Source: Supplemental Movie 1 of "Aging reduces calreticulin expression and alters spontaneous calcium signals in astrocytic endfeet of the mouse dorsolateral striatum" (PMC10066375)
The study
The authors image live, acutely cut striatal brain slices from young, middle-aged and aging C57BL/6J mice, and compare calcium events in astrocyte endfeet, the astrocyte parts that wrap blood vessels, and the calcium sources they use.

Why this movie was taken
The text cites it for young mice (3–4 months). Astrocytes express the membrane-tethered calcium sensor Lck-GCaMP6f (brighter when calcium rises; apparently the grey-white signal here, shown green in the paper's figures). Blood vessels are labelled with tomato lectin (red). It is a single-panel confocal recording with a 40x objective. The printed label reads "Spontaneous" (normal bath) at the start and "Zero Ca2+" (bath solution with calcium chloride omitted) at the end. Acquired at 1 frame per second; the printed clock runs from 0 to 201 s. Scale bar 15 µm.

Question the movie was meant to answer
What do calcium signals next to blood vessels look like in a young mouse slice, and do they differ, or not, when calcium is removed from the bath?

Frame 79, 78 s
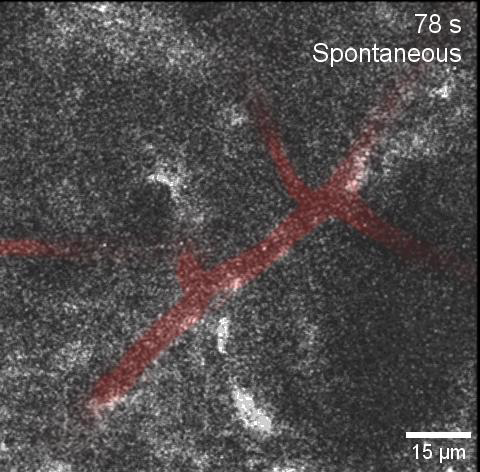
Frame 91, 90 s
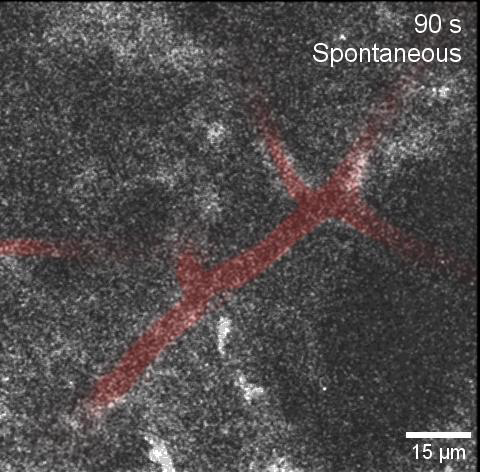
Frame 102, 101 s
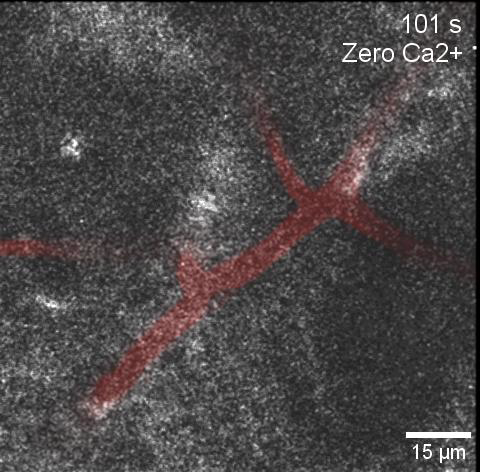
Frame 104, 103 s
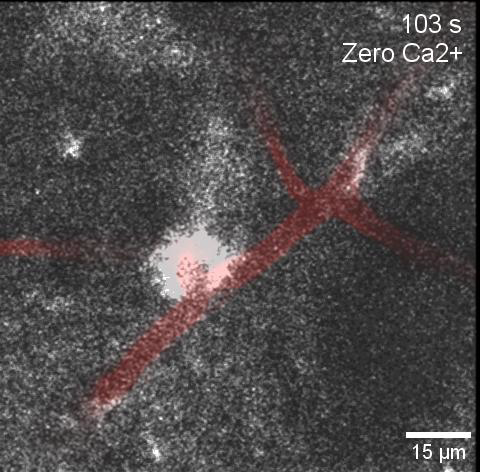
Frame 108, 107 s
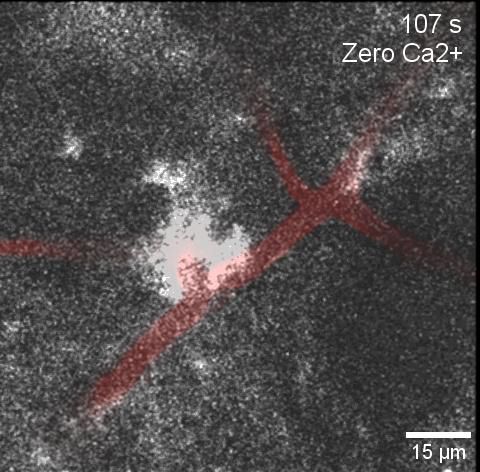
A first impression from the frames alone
A process region precedes activity on a distant vessel branch more often than on the vessel it sits next to. Seen: the region is active at about 38-50, 76-92, 101-111 and 156-166 s. The upper branch without the persistent patch lights at about 86, 108 and 162 s, several seconds after the last three bouts began. The nearer side-branch endfoot responds only at 102 s. At 160-161 s an intermediate site lights beside the base of the upper branch just before that endfoot. Inference: this astrocyte arbor may feed the upper-branch endfoot preferentially, so functional wiring would follow process anatomy and not distance to the wall. Caveats: the upper branch also fires at 19 s with no such lead, the 108 s event lies nearer the branch tip than the others, and n is three.

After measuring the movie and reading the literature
Process-before-endfoot order not beyond chance in this slice
A patch of astrocyte processes flashed before three of six flashes on a vessel branch about 20 µm away, but shifting the flashes in time gives that order often enough that no special link is shown.

What cannot be shown comes first. Whether this arbor belongs to a cell that contacts the branch, and whether it drives it, is untested: there is no cell fill, no stimulation, one plane and few events.

What is seen: a patch of astrocyte process brightens in four bouts, from 37, 76, 101 and about 156 s. The branch lights at 86, 108 and 162 s, well above noise. A small site between process and branch lights at 160 s, just before the base. The near side branch has one large event, around 101 s. So far the first reader saw correctly.

The branch is really two endfoot domains. The base fires at 19, 86 and 162 s, the tip at 35, 63 and 108 s; the tip events at 35 and 63 s were missed. Counting all, 3 of 6 branch events follow a process bout within ten seconds, 2 of 3 at the base and 1 of 3 at the tip. At 35 s the order reverses. One of the three leads has a damaged onset, because the movie joins two clips there.

The claim needs two tests. First, is the lead more regular than in time-shifted data? Not significantly: p is 0.10-0.27 by branch event and 0.08-0.22 by process bout. Second, does the process favour the far branch over the near endfoot? Branch minus side branch gives p = 0.25-0.59. The preference rests on a single near-endfoot event, which accompanied a bout.

Some results go the other way. Only 5 of 88 distant neuropil tiles lead as many branch events as the best process tiles, and only 2 of 81 with comparable event numbers. The region is therefore near the top of the field, as expected either from some real spread or from picking the best example by eye. In Supplemental Movie 5, 7 of 12 endfoot tiles had a distant tile preceding all but at most one event, and 5 had none, so such coincidences are common but not universal.

My reading is mostly chance overlap, about 65%, with ordinary non-selective spread the main rival, about 25%; the glow towards the tip at 102-108 s suits it. The source paper already reports events moving towards and away from vessels in about equal shares, and spread from distal processes to the soma is known in hippocampus. Preferential wiring is not reported in what I read (Figs 1-4), and this one field does not establish it.

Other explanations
1. Ordinary, non-selective spread within one astrocyte, about 25% as the main account of the leads (more likely for the single 101-111 s episode). For: contiguous glow over the near side branch and towards the tip; known kind of event. Against: onset cut by the edit; different routes in each episode; no cell outline.
2. Common drive (transmitter or slow network state), about 5%. For: another region (87-94, 108-117 s) also rises near these times. Against: no field-wide rise seen; synchrony not formally tested.
3. Preferential wiring to the distant branch, about 5%. For: 2 of 3 base events led, intermediate site once. Against: preference test p = 0.25-0.59; near endfoot has only one event, and that one accompanies a bout; process also fires without either endfoot following (37 s).
4. Artefact as cause of the flashes: below 1%. Overlay, drift (1-1.7 px, after the edit) and bleaching do not make local 13-25 SD events. Clipping affects the large events. The edit does damage one of the three leads.

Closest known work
Nearest opened: PMC10066375 itself. Same: spread between neuropil and endfeet, both directions. Differs: does not match named process regions with particular endfeet. Left as new if true: only the choice of a farther over a nearer endfoot, which is not established here.
- PMC11089000 (passages opened): conditional spread from distal processes to the soma over seconds, hippocampus in vivo. Differs: target is the soma; no match for endfeet.
- PMC12204480 (passages opened): separate statistics for soma, processes, microdomains and endfeet. Differs: no process-to-endfoot lag in passages seen.
- PMC8980042 (passages opened): endfoot coverage and replacement; no calcium routing in those passages.
- PMC4354411 (abstract only): evoked calcium signal propagates to endfeet; no choice between endfeet.

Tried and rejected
- Splitting the branch into base and tip weakens the case (2 of 3, 1 of 3).
- First shift test printed nothing; rerun lighter.
- The first tile search dropped edit-cut onsets, which was unfair to the process region; redone with them kept. My earlier wording that unrelated patches do just as well was too strong: 5 of 88 do.
- Movies 2 and 3 tile control did not exclude neighbours; Movie 5 control did and was mixed, 7 of 12.
- Reverse order: 1 of 4 bouts preceded by a branch event within 8-12 s, 3 of 4 at 15 s (p = 0.24), the same as forward at 15 s.
- Positive control: traces find the side-branch event at 136 SD and its co-activity with the process.
- Searches found no study of this preference; limited open-access title and abstract search.

